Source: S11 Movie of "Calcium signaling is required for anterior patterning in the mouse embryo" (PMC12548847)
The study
The authors use a genetically encoded calcium reporter and live imaging to describe calcium activity in mouse embryos from E0.5 to E5.5, and use drugs to test its role at E5.5, when cells of the distal visceral endoderm migrate.

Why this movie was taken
Most embryos in the study were filmed after being dissected free. This E5.5 embryo is still attached to maternal tissue (decidual endometrium) and still surrounded by the extraembryonic Reichert's membrane. No drug treatment is mentioned. GCaMP6f reports calcium (brighter when calcium is higher) and is shown in false colour, apparently from dark blue (low) through purple to red and orange (high). Left panel: GCaMP6f with membrane-tdTomato (grey, cell membranes); right panel: GCaMP6f alone. The caption gives the cross as GCaMP6f:CD1, but the frames are labelled mem-tdTom, so the exact genotype is unsure. The printed clock runs from 0 to 290 s over 30 frames, about 10 s apart. Scale bar 25 µm.

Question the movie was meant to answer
What does the calcium signal do over time, and where, in an E5.5 embryo not yet fully removed from its uterine surroundings?

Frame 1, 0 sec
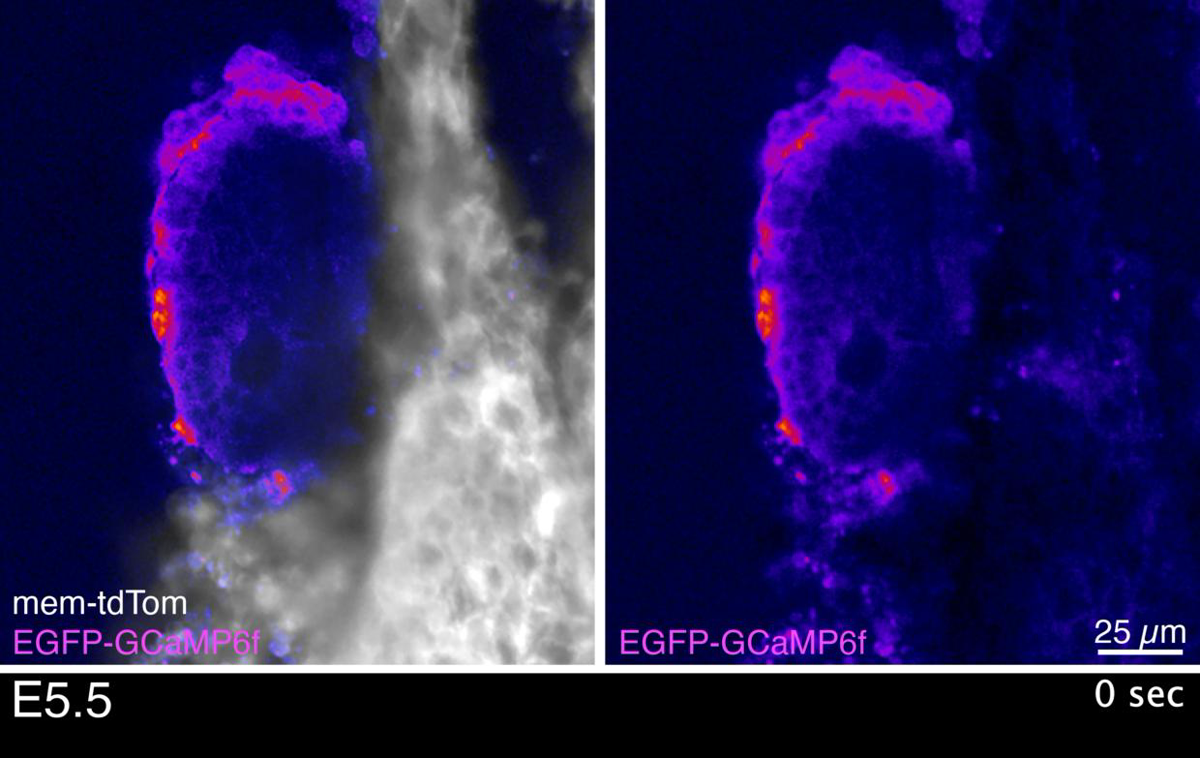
This is a mouse egg cylinder just after implantation. At this stage an inner epiblast, which builds the fetus, and extraembryonic ectoderm are wrapped in a one-cell-thick visceral endoderm. Outside that lie Reichert's membrane with its parietal endoderm and trophoblast, and then maternal decidua. From other work, distal visceral endoderm cells migrate to one side at about E5.5, helping set the head–tail axis. Cells raise cytosolic calcium by opening stores in the endoplasmic reticulum or channels in the plasma membrane, then pump it back within seconds to minutes. The movie asks which cells do this with the embryo's surroundings partly intact.

At the start, the GCaMP6f signal is strongly uneven. A few flattened cells along the outer rim are brightest, a multilayered cap at one end is moderately bright, and the inner cells are dim. The flat cells may be visceral endoderm or parietal endoderm on Reichert's membrane. The small dark space ringed by inner cells is probably the proamniotic cavity, which would place the epiblast at that end and make the cap ectoplacental cone. The decidua carries mem-tdTomato but little GCaMP6f. One frame cannot separate high calcium from abundant reporter or stressed cells, and tissue depth probably dims the side facing the decidua.

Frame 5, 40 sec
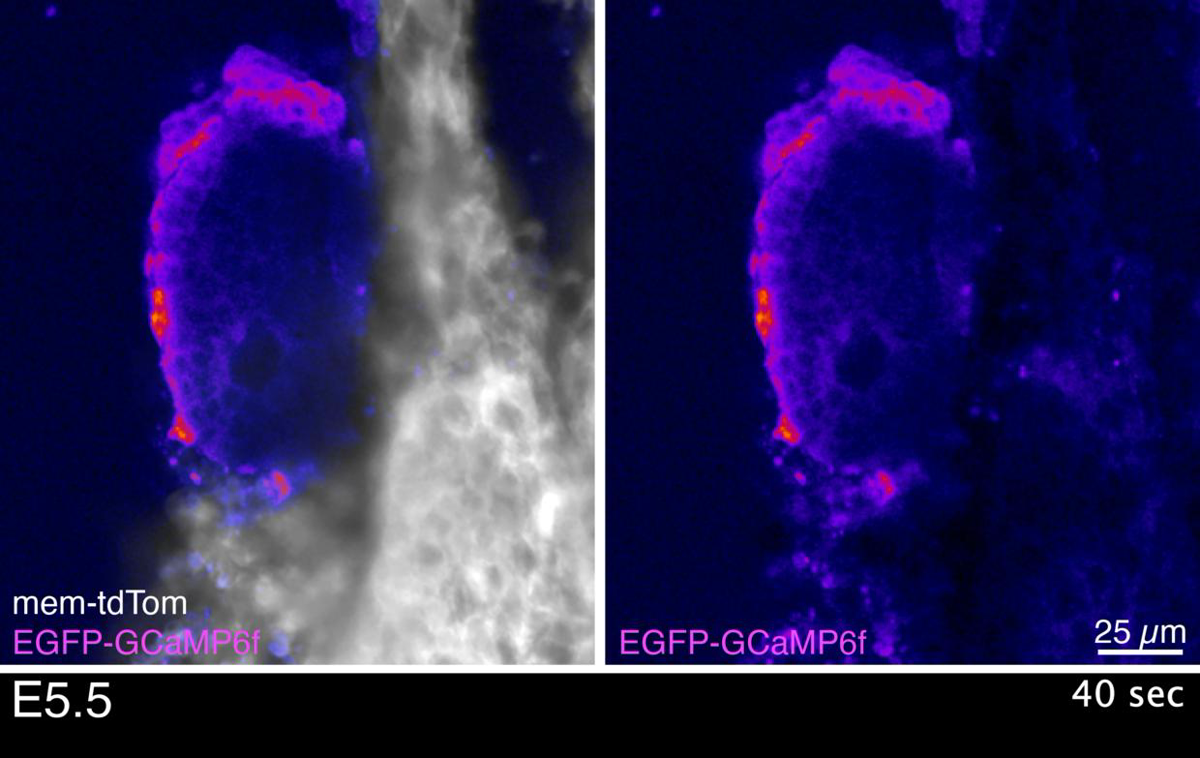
Several surface cells lower their calcium within the first 10–20 seconds, while most of the embryo stays steady. On the rim away from the decidua, a cell on the cap side of the brightest pair loses about a third of its GCaMP6f signal by 20 seconds and stays dimmer. Part of the brightest pair also falls by about a third at 10 seconds. That fits cells clearing calcium at the end of transients, probably by pumping it into the endoplasmic reticulum and out of the cell. Some may instead be recovering from a response to the start of illumination, which one recording cannot separate.

At 40 seconds several separate sites brighten together: the dimmed part of the pair, the rim cell on its cavity side, a strip between the pair and the cell that dimmed first, already rising at 30 seconds, and a small spot on the decidua-facing rim, which nearly doubles. The cap and the brightest core of the pair hold steady, so a general gain in signal is unlikely. That core, steady beside flickering tissue, suggests sustained calcium or abundant reporter in one cell and pulses in a cell beside or beneath it.

The cells around the cavity show no clear pulse, and no wave crosses the tissue, so signalling here looks local.

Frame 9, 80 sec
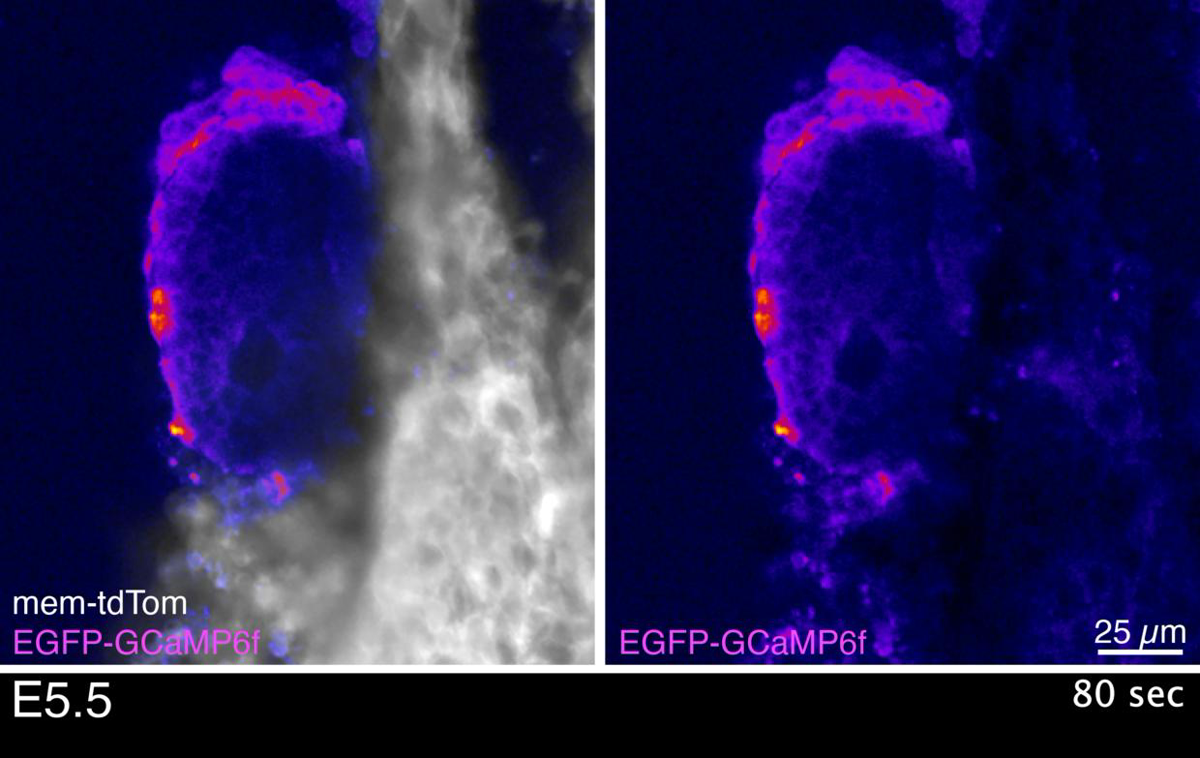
Calcium pulses now appear in several surface cells in turn, and in at least one inner cell. On the rim away from the decidua, the strip on the cap side of the brightest pair nearly doubles its GCaMP6f signal at 70 seconds and is back at baseline by 80. At 80 the inner and upper part of the pair rises by about half, some 10 µm away, while its core stays steady. The inner edge of the cap doubles in the same frame. These are too far apart for a simple focus change, and the tissue between holds steady, so release from stores or brief channel entry followed by pumping would fit. Strip and pair could be two neighbours firing in sequence or independently; one such pair of events cannot decide.

At 50 seconds a cell-sized patch in the wall of the cavity, probably epiblast, rises by about half and is back at baseline by 60. Its surroundings do not change, so inner cells can probably fire as briefly as surface cells. A much smaller spot on the cavity's cap side doubles at 70 seconds only, too small to assign to a cell.

The rim cell near the cavity end gains a more intense spot by 80 seconds, but its total signal hardly changes. Local redistribution or slight movement explains this better than a rise through the whole cell. The decidua-facing spot fades by 50 seconds.

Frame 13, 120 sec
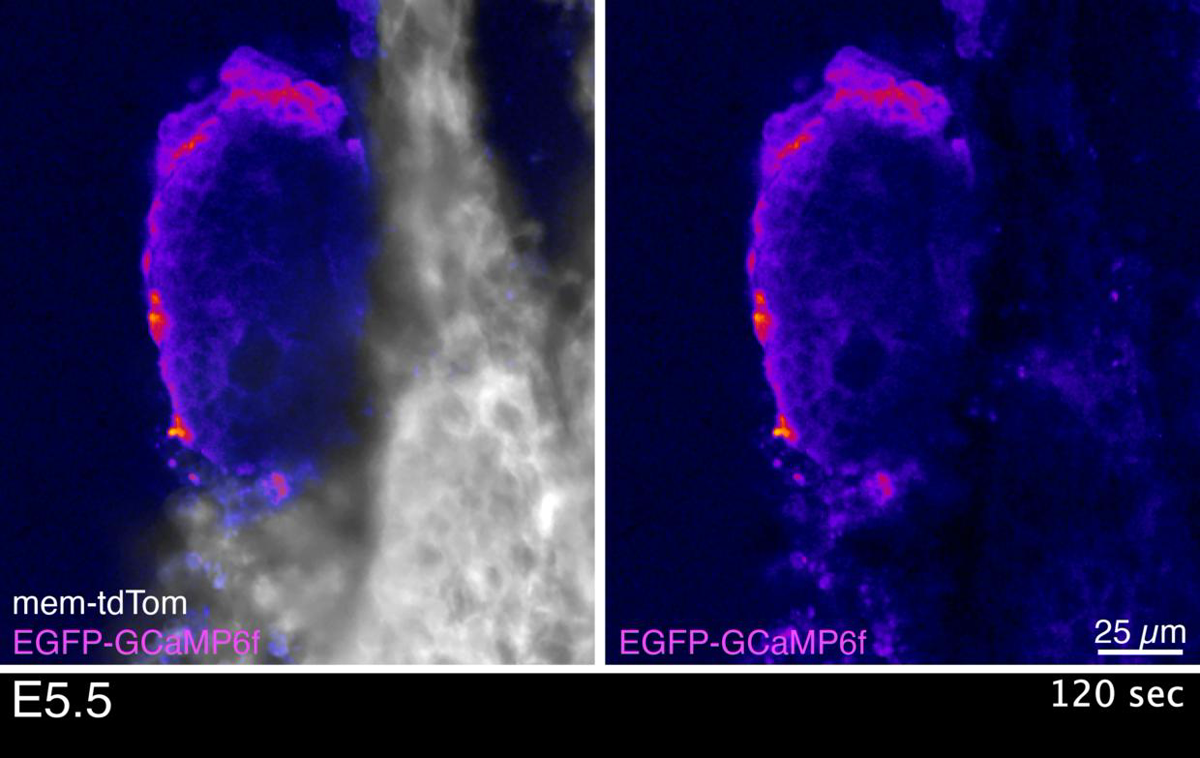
A single surface cell gives the strongest calcium spike so far. On the rim away from the decidua, the cell on the cavity side of the brightest pair more than doubles its GCaMP6f signal at 110 seconds and is almost back at baseline by 120. Fast release from the endoplasmic reticulum, or brief channel entry, followed by pumping would fit. The core of the pair holds steady beside it, so a focus shift is an unlikely cause.

The strip on the other side of the pair, which fired at 70 seconds, brightens again in the same frame, mainly at its cap end. The two sites lie about 20 µm apart with the pair between them, so they are different cells. The strip may therefore fire repeatedly, here 40 seconds apart, while the larger spike belongs to a neighbour. Their shared frame could be chance or a common trigger.

The pair's inner part is back at its lower level from 90 seconds, as expected after the pulse at 80. A small inner patch near the cavity, probably epiblast, climbs slowly by about 40% between 100 and 120 seconds, slower than the surface spikes. A second inner patch, deep beneath the cap and far from the cavity, is just starting to brighten at 120. No wave links either patch to the surface.

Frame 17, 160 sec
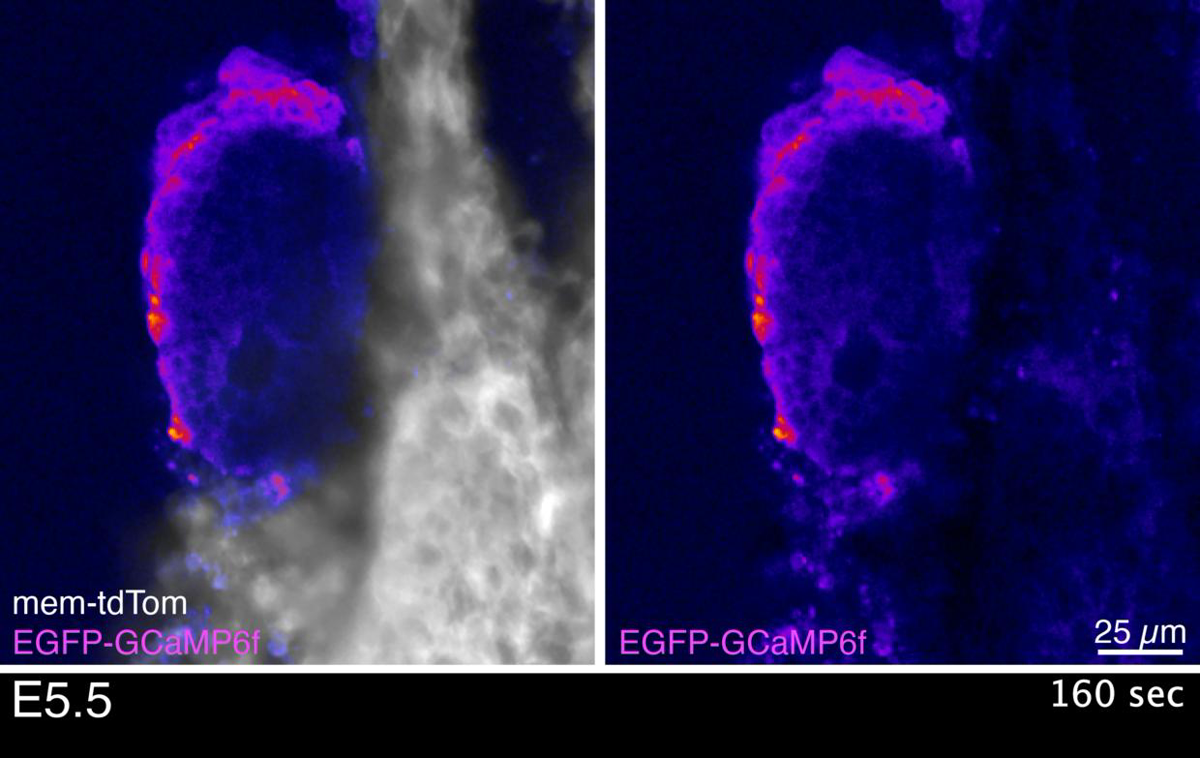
The strip on the cap side of the brightest pair fires a calcium pulse at 160 seconds, its third clear brightening after those at 70 and 110, which suggests one cell refilling and emptying its stores every 40–50 seconds. A patch of the surface layer nearer the cap rises by about three quarters in the same frame, and the inner edge of the cap climbs from 150 to 160. The brightest core of the pair and the body of the cap stay level, so a general gain in signal is unlikely. Sampling every 10 seconds cannot separate coincident firing from rapid spread. The inner part of the pair has its own pulse at 140, out of step with the strip, so neighbours are not locked together.

The strip lies just inside an already bright, flattened cell that hardly changes. The rim therefore probably contains two layers here, perhaps visceral endoderm beneath parietal endoderm.

Inside the embryo, a patch about 45 µm from the cavity and closer to the cap gains up to about 80% between 120 and 140 seconds and is near baseline by 160. Its position suggests extraembryonic ectoderm, and its course of 30–40 seconds is slower than the surface spikes. The patch near the cavity, probably epiblast, fades by 140.

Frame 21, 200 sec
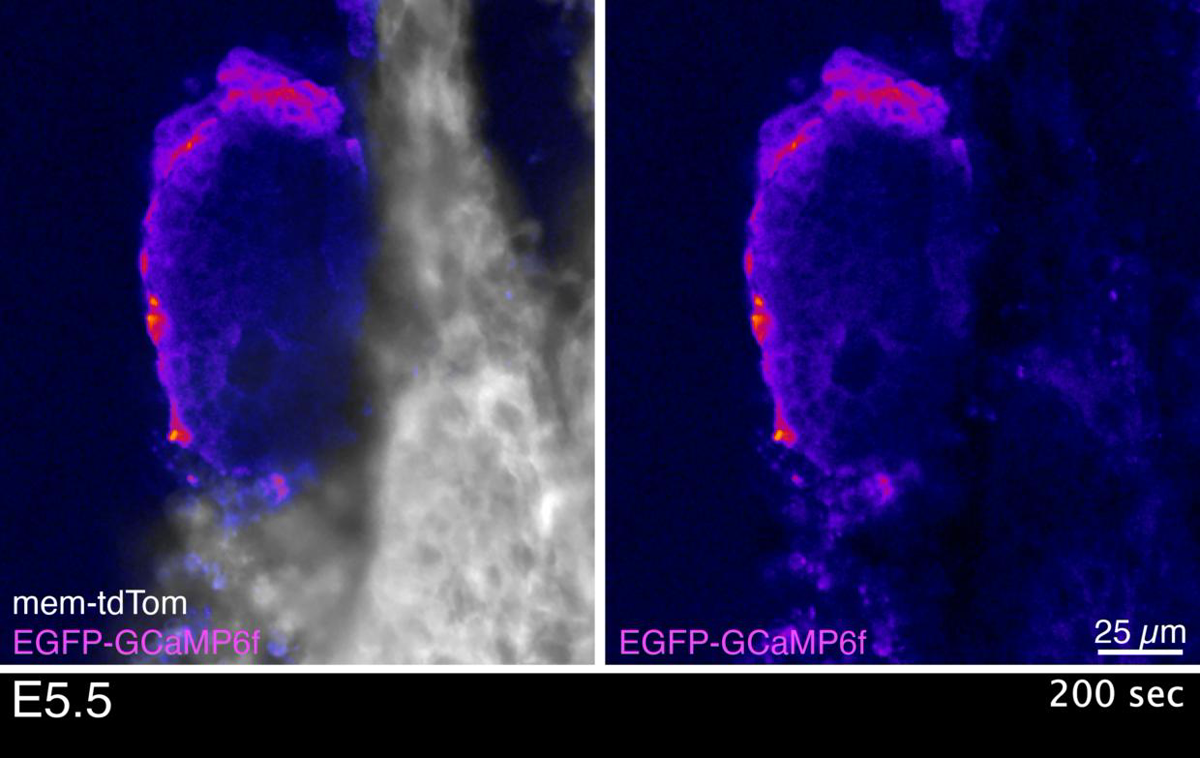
The surface regions that raised calcium at 160 seconds clear most of it by 170. The patch nearer the cap and the inner edge of the cap return to baseline within one frame. The strip beside the brightest pair loses most of its signal as fast but keeps a small excess until 180 seconds. Such a fall fits pumps returning calcium to the endoplasmic reticulum or out of the cell soon after release or entry stops. GCaMP6f itself lets go of calcium within a fraction of a second (PMC5138832), so the sensor does not set this pace. The flattened cell just outside the strip stays bright throughout, which makes a focus shift less likely and supports two separate layers there. Because the regions rose and fell in nearly the same frames, they may share a trigger or coupling, but one coincidence cannot show that.

The lower inner part of the pair, toward the cavity, brightens by about a third at 170 only. The rim is then quiet from 190 seconds apart from a faint rise at 200 in the cell that spiked at 110. The strip does not fire again by 200, which breaks its earlier 40–50 second spacing unless that pulse fell between frames. The pair's core and the rim cell near the cavity end stay high, so they probably differ from the pulsing cells through sustained calcium, abundant reporter or stress. Probable epiblast shows no clear cell-sized pulse, and nothing spreads inward from the surface.

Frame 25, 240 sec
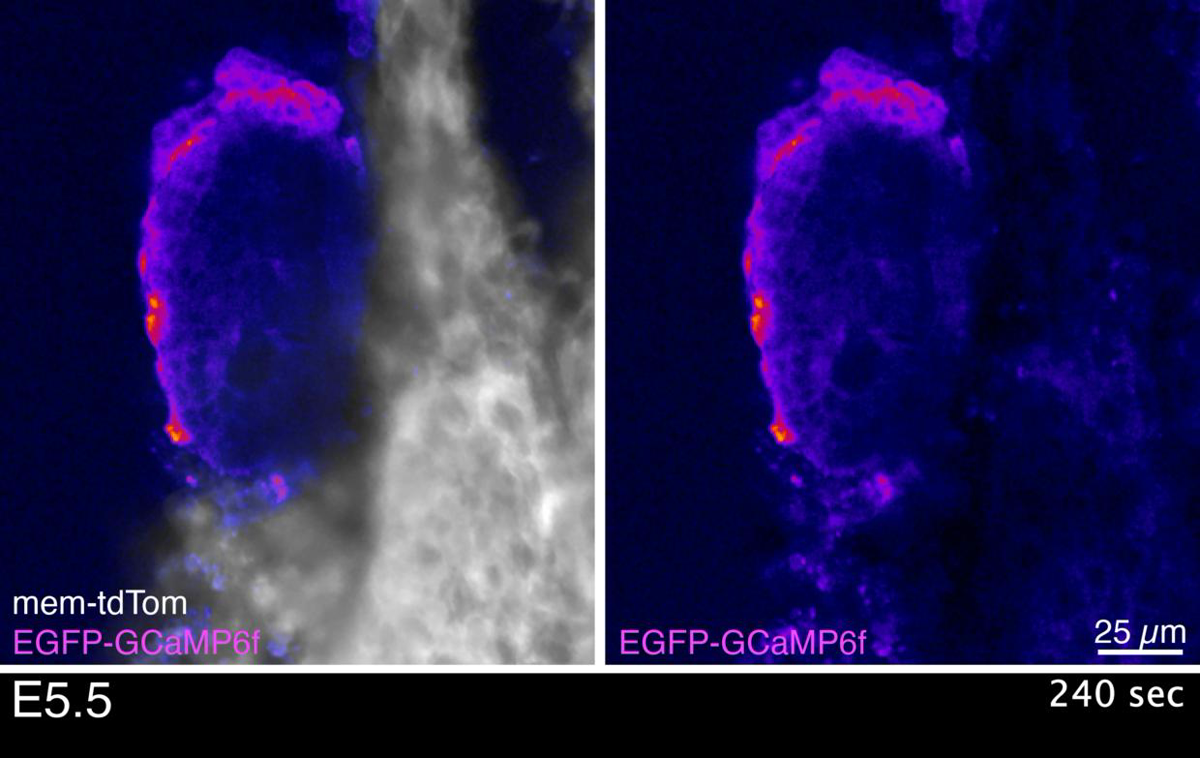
Surface cells along the rim away from the decidua fire in three consecutive frames, at different places. At 220 seconds the inner part of the brightest pair rises by about 40%, and the patch nearer the cap rises too. At 230 the strongest pulse comes from a cell on the cap side of the strip that fired at 160, roughly 10 µm farther on. At 240 the inner part of the pair rises again. The flattened cell just outside and the pair's core barely change, so local pulses explain this better than a focus shift, with the pulsing cells probably in the visceral endoderm.

The cell at 230 lies where calcium was high in the first 10 seconds, so this may be its second pulse. It has lost most of the rise by 240 but is still above baseline, slower than the 110-second spike. The pair's inner part shows that a cell can fire again within 20 seconds, so store refilling or channel recovery can be fast. The order of firing does not travel steadily along the rim, since activity returns to the pair after moving away from it, and so does not look like a wave.

Inside the embryo, a small spot on the cavity's cap side rises by about half at 240 seconds. It is smaller than a whole cell and could be part of one cell firing. Other inner tissue stays quiet.

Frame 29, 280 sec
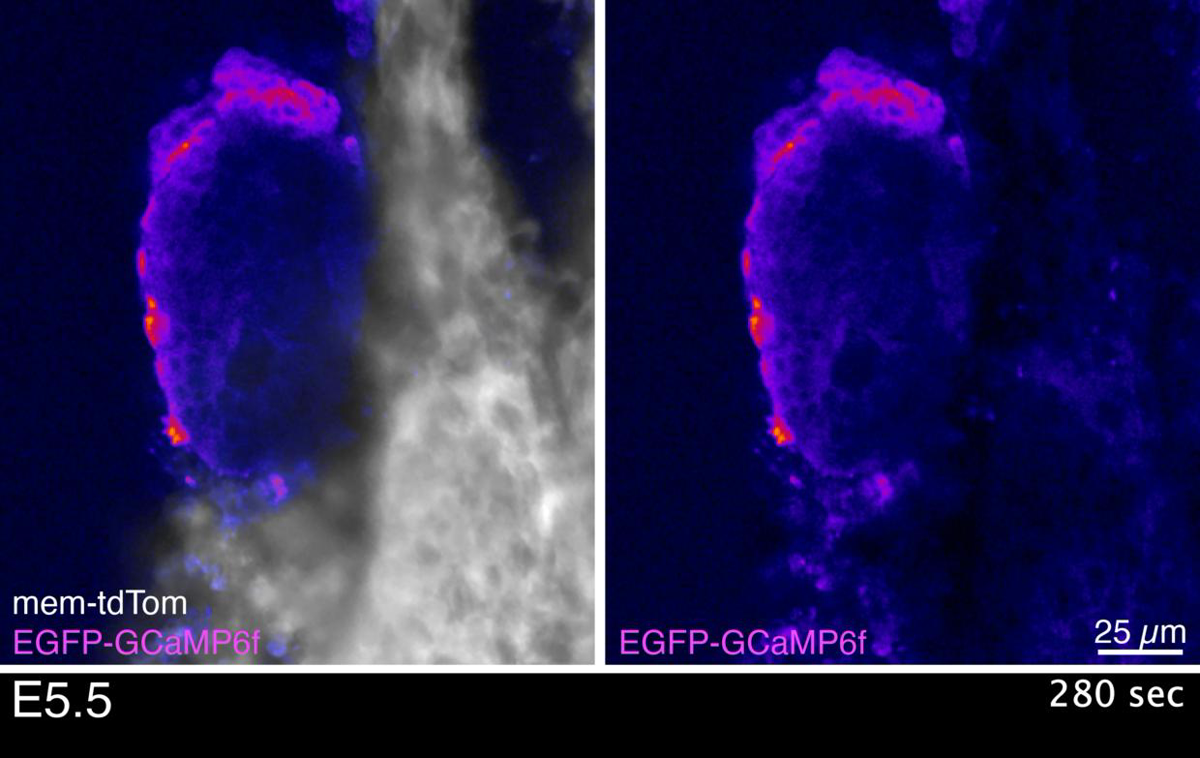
A cell-sized patch deep inside the embryo gives a clear calcium pulse. About 16 µm from the cavity on its cap side, GCaMP6f is near background at 250 seconds, doubles by 260, is only slightly raised at 270 and is gone by 280. The cavity wall and surrounding cells keep their outlines and brightness, so a real transient is more likely than a focus shift. Brief store release or channel entry followed by pumping would fit. The patch could be epiblast or extraembryonic ectoderm, because their boundary is not visible.

The small spot seen at 240 persists at 250 and ends before the patch is brightest. It lies about 10 µm to one side, so calcium might have passed from one cell to the next, or two cells fired independently.

At the surface, the cell that spiked at 110 seconds rises again at 270, more weakly, by about half, and dims by 280. The strip on the cap side of the pair brightens only slightly at 260. Both lie on the rim away from the decidua, where the brightest cells stay high. No visible signal crosses the tissue between the inner patch and the surface, so the patch probably fired on its own.

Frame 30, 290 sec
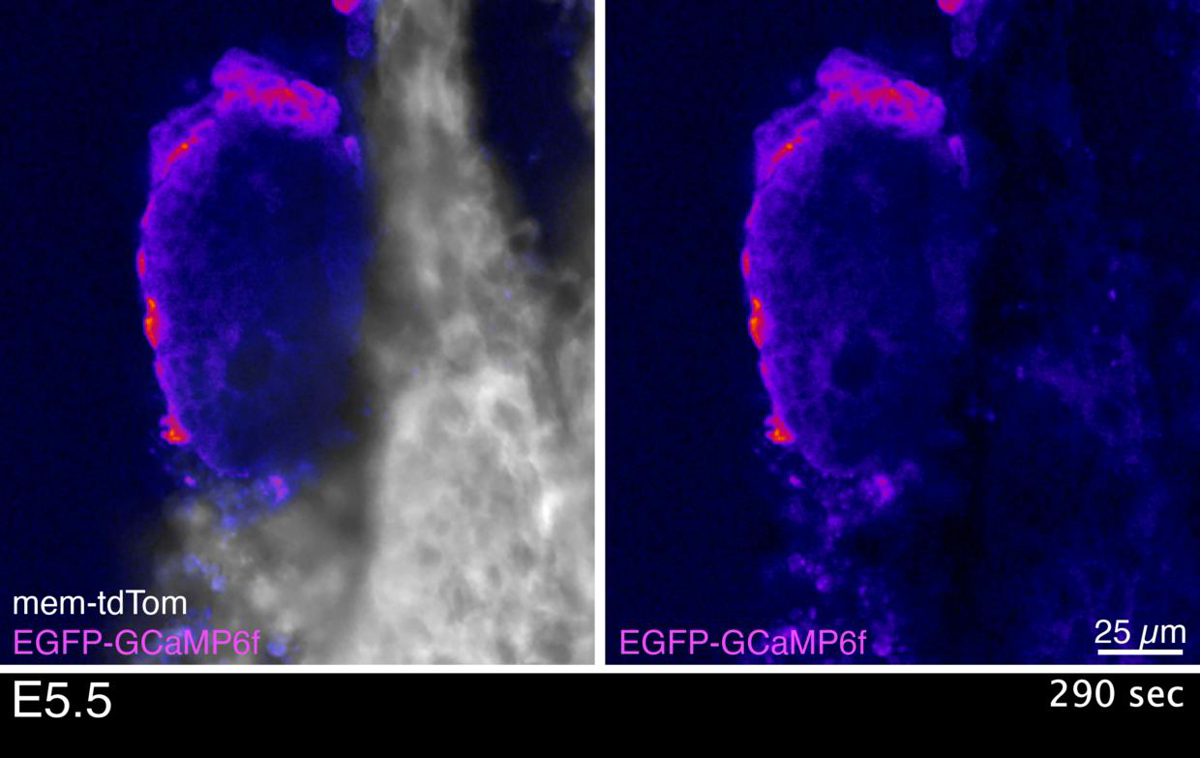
A cell outside the main embryo body, beyond the cap and against the decidua, raises its calcium sharply in the last 10 seconds. Its GCaMP6f signal about doubles between 280 and 290 seconds, while the cells attached to it, the cap and the brightest rim cells do not rise. Store release or channel entry could act this fast. The cell is cut off by the field edge, but its neighbours hardly move, so movement into view is an unlikely cause. It carries GCaMP6f without detectable mem-tdTomato, like the embryo and unlike the decidua, so it is probably embryonic, perhaps trophoblast.

A small area just inside the brightest pair dims, consistent with calcium clearance or slight movement. The inner patch near the cavity does not fire again. The deep patch beneath the cap, bright at 120–140 seconds, rises again by about a quarter, so the same cells, probably extraembryonic ectoderm, may be starting a second slow transient.

Across 290 seconds, calcium activity stays brief and local, mostly at the surface, with several cells firing more than once and no clear wave. Without cell-type markers or tracked migration, the movie cannot show what these pulses do.

